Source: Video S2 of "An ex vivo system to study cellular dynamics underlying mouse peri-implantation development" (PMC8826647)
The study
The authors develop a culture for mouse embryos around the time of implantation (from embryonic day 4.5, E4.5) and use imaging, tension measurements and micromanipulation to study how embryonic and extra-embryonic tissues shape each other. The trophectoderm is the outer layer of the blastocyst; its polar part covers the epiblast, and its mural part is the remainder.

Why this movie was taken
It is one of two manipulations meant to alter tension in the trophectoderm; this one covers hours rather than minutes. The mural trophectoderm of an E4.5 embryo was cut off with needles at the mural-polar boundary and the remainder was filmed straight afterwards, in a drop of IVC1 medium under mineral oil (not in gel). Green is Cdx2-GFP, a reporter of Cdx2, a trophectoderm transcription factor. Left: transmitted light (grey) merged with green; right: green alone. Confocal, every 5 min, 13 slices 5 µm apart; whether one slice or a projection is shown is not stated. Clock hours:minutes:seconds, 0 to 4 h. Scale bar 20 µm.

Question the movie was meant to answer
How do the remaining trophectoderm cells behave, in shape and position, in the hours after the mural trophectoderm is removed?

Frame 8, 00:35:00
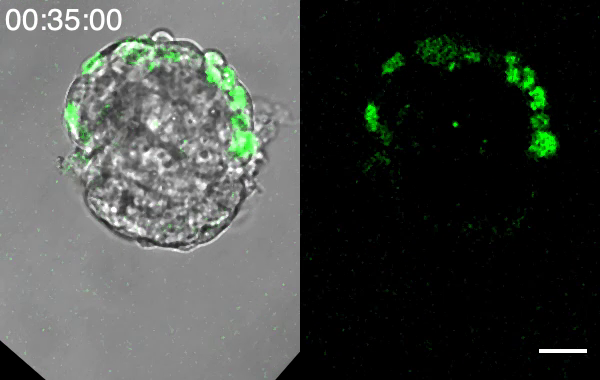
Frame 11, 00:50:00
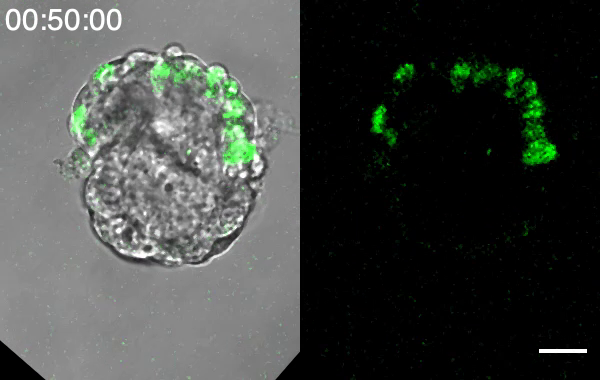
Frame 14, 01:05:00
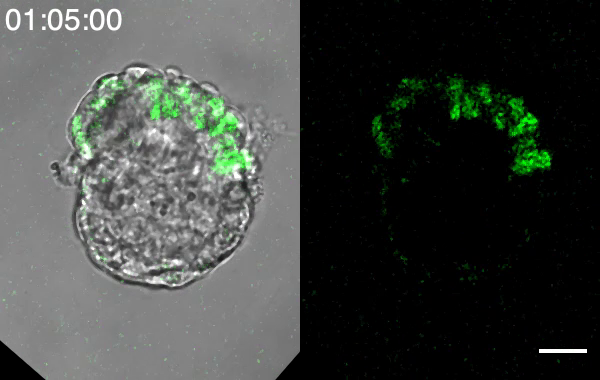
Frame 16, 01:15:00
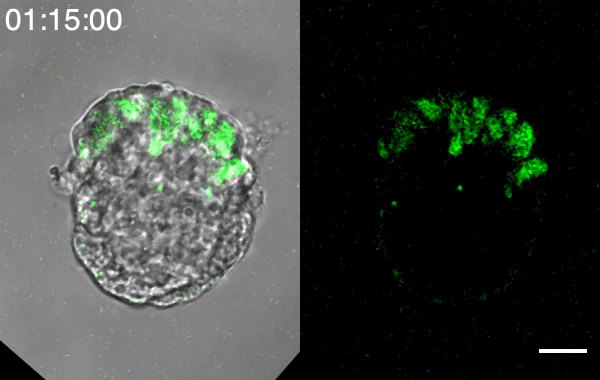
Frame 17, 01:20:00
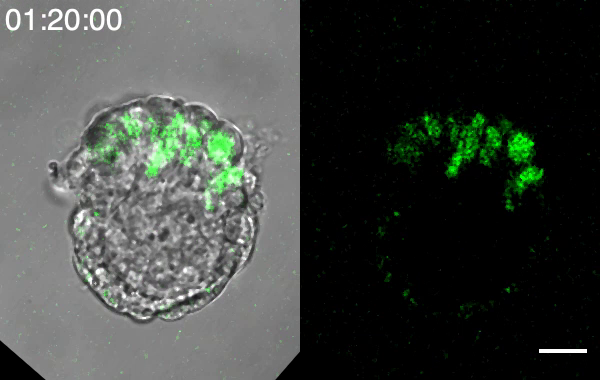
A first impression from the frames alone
A transient waist at the trophectoderm margin, with a dark line running between its notches. Seen: the outline develops indentations at both margins by 00:40-00:50, giving two lobes. The dark line that sharpens at 00:45-00:50 runs obliquely between them. The line fades by 01:00, but the waist remains through 01:20 as the cap gathers. The notes treat the line as a tissue boundary or a cavity remnant and do not link it to the waist. Known: cut epithelia often assemble a contractile actomyosin cable at the free edge. Inference: a purse string at the rim could pinch the explant and then slip toward the crown, so the margin would shrink without resealing over the core.

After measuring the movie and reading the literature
Embryo waist real; drawstring at cut edge unsupported
In one filmed mouse embryo whose outer wall was cut away, a waist appears between two lobes, but it narrows hardly at all while the cap above draws in and the tissue below swells out, so a drawstring at the cut edge is not needed to explain it, though it was never directly tested.

What is missing comes first: this movie carries no actin, myosin or epiblast label, and no inhibitor or recoil test was done, so the cause of the waist is untested. What follows concerns 1 of 1 embryo.

When the mural trophectoderm is cut from an E4.5 mouse embryo, a trophectoderm cap remains over a core of epiblast and primitive endoderm. The first reader saw a waist between cap and core, joined by a dark line, and proposed a contractile ring at the cut edge.

The waist is real. Two lobes are clear from about 00:40 to 01:20, sharper on the left, though the outline already steps inward at the cut in the first frame. The line is real but overstated: its right arm stands above chance at 00:30-00:55, marginally at the end, and is gone by 01:00. Its continuation to the right notch is at chance at 00:40-00:50, and by eye it stops about 18 um short. A similar band recurs beneath the green cells at about 02:00.

A drawstring should narrow the neck. By hand reading it went from 69 um at 00:10 to 64-65 um at 00:40-00:55, a small fall in the predicted direction but near reading error, then widened to 73 um at 01:20. Meanwhile the cap narrowed from 82 to 65 um and the lower lobe grew from 67 to 78 um. Most of the waist therefore comes from the cap drawing in and the core swelling out. The green margin did contract, but after 01:05, and could not be measured at 00:40-00:55. A ring that holds the neck steady is not excluded.

Figure S1 shows an E4.75 embryo from the uterus with a similar hourglass: columnar trophectoderm above, epiblast and endoderm below, actin-rich interface between. Its mural arms look splayed, so it cannot show that damage is unnecessary. Figure S2I notes a shape change 30 min after surgery, 'due possibly to pTE contraction', but its example is flared, not waisted. Figure 1J shows the lobes at 01:00 without comment. None of 3 other movies repeats the two-sided waist; Video S3 shows a one-embryo shoulder.

The cable idea has precedents. Actomyosin is enriched at the polar/mural boundary at E4.75 (PMC6686005). PMC7816124 removed mural trophectoderm, inhibited myosin, and judged the boundary cable unlikely to constrain the epiblast. Only the early time course is left as new.

Conclusion: an ordinary two-tissue junction, about 65%; a rim purse string, about 15%. Cytoskeletal labelling at 00:30-01:20 would decide it.

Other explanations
1. Purse string at the cut rim that pinches and then slips to the crown (about 15%). For: neck falls about 4 um to 00:40-00:55; green margin chord shrinks after 01:05; actomyosin enrichment at the polar/mural boundary is known at E4.75 (PMC6686005); in the ablated GFP-Myh9 embryo the spot at the ablated edge rises from 161 to 245, near saturation, over 20 min, though that is one plane of one embryo and a left focus was already saturated before ablation. Against: the fall is near reading error, and the neck widens from 01:00 while the cap keeps narrowing; no cytoskeletal label; PMC7816124 reports the boundary cable only from cup to egg-cylinder stage and thinks it unlikely to restrict the epiblast horizontally.
2. Cavity remnant or cleft (about 10%, line only). For: a dark band and bright patch are inside the explant at 00:00. Against: no stable position before 00:30.
3. Tilt, refocus or debris making the notch (about 10%). For: drift, debris in both notches, later out-of-focus tier. Against: smooth change over about 9 frames.

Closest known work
Nearest: PMC7816124 (opened, passages): E4.5 embryos with mural TE removed and cultured with blebbistatin or Y27632, close to the proposed test; reports rising pTE contractility, cable-like actomyosin across the pTE surface, and discusses and discounts force from the polar/mural boundary cable. Differs: scored at 20 h, no early waist. PMC6686005 (opened, passages): actomyosin-rich, ROCK-dependent polar/mural boundary at E4.75, then ExE folding by apical constriction; an intact-tissue boundary, not a wound edge. PMC8826647 (source, opened): same embryo; constriction reported, waist shown but not described. PMC10157138 (opened, passages): argues ExE forms by polarity inversion and that dissection damage can mimic a fold. PMC3991392: opened, search words gave no match. PMC8126771 and PMC4309897: abstracts only, general purse-string cases. Left as new: only the time course of a waist in one embryo.

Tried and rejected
Whole-outline solidity: mask bridges the notch, blind to the waist. Ridge length: frames without the line give equal or longer ridges. Oriented-path contrast with searched null: supports the right arm at 00:30-00:55, not a stable link to the right notch; also positive in other frames. Green-margin chord: fails at 00:40-00:55. GFP-Myh9 foci: edge spot rises, saturating; a different manipulation. Literature searches for a purse string at a cut blastocyst edge: none in the titles and openings returned. Withdrawn on recheck: calling the Figure S1 embryo intact and concluding that no wound is needed for the hourglass.

